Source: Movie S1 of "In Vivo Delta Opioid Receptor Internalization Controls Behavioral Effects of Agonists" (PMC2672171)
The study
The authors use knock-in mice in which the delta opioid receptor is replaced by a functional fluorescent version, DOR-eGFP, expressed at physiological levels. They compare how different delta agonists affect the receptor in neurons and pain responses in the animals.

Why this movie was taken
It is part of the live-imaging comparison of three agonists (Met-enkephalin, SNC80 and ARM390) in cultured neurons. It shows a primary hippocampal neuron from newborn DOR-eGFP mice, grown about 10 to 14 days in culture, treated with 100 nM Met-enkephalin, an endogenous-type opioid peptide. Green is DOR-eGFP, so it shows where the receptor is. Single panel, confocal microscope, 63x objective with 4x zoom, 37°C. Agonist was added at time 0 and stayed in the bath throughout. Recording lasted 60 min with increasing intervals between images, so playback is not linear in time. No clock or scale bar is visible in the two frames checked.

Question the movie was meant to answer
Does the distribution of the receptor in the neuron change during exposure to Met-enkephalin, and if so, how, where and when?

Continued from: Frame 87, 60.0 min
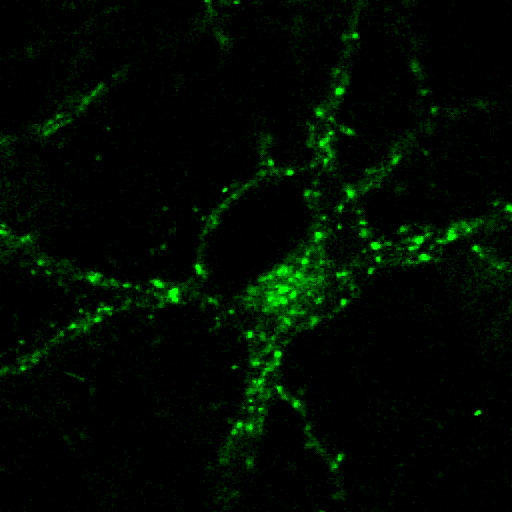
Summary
The delta opioid receptor is a Gi/o-coupled receptor that, at rest, sits mostly in this neuron's plasma membrane, as reported for DOR-eGFP mice (PMC4341027). At 0.0 min DOR-eGFP lines the soma and dendrites smoothly, with a dim perinuclear pool that is probably biosynthetic receptor. The surface pattern largely holds through about 8 min in Met-enkephalin. At about 14 to 15 min the dendritic lining and the somatic rim over the nucleus break into puncta together; the membrane beside the pool and between neighboring dendrites follows at about 16 to 17 min, as puncta multiply in the cytoplasm. This sequence fits arrestin- and clathrin-dependent uptake into early endosomes, established in other work, although this movie does not show the machinery. From about 16 min the perinuclear pool also gains receptor: it is about twice as bright by 30 min and three times by 60.0 min, with more spots, while the dendrites change much less. At the periphery, compartments regroup locally until 60.0 min, and a dim, beaded rim remains traceable. The smooth pattern never returns while agonist stays present, so uptake may be balanced by recycling or new delivery. Because image intervals lengthened, true times within the hour are probably earlier than these labels.

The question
Yes, the distribution changes, in two stages. First, receptor moves from a continuous surface lining to discrete, mostly internal puncta in soma and dendrites, best seen by comparing 0.0 with 29.3 min; 44.0, 54.4 and 60.0 min show that it persists. Second, receptor builds up gradually in the perinuclear pool. The timing is answered only partly: the main surface shift falls between labels of about 14 and 20 min, but real onset and speed are uncertain. Internalization is the best reading, although puncta on the membrane could be surface clusters. Receptor fate is not answered. One neuron cannot prove that agonist caused the change, but the study's companion neuron in 100 nM ARM390 keeps its surface lining, which argues against imaging or time in culture as the cause.

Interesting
1. The soma does not simply lag behind the dendrites: the rim over the nucleus beads with them, while the membrane beside the pool and between two dendrites breaks up about two label minutes later. Endocytic capacity may differ between patches of one membrane. Low to moderate confidence, since focus drifted. Test with z-stacks, surface-only antibody labelling and clathrin imaging.

2. The perinuclear gain is real in this plane: when the outer processes are back near their early brightness, the pool is still two to three times brighter. The companion SNC80 neuron shows a similar relative gain, and the 100 nM ARM390 neuron shows no comparable rise. Endosomes or lysosomes filling with internalized receptor fit best, since internalized DOR is degraded in lysosomes in other work (PMC7583997), but new synthesis is not excluded. Fairly sure of the gain, unsure of its source. Test with surface-labelled receptor, LAMP1 and Rab7 markers, and cycloheximide.

3. The thin side branch has receptor-rich swellings near its tip before uptake, and puncta remain near those sites at 29.3, 44.0 and 60.0 min. Local structures may anchor receptor or endosomes. Moderately sure of the position, unsure of the identity. Test with axonal, synaptic and early-endosome markers and faster imaging.

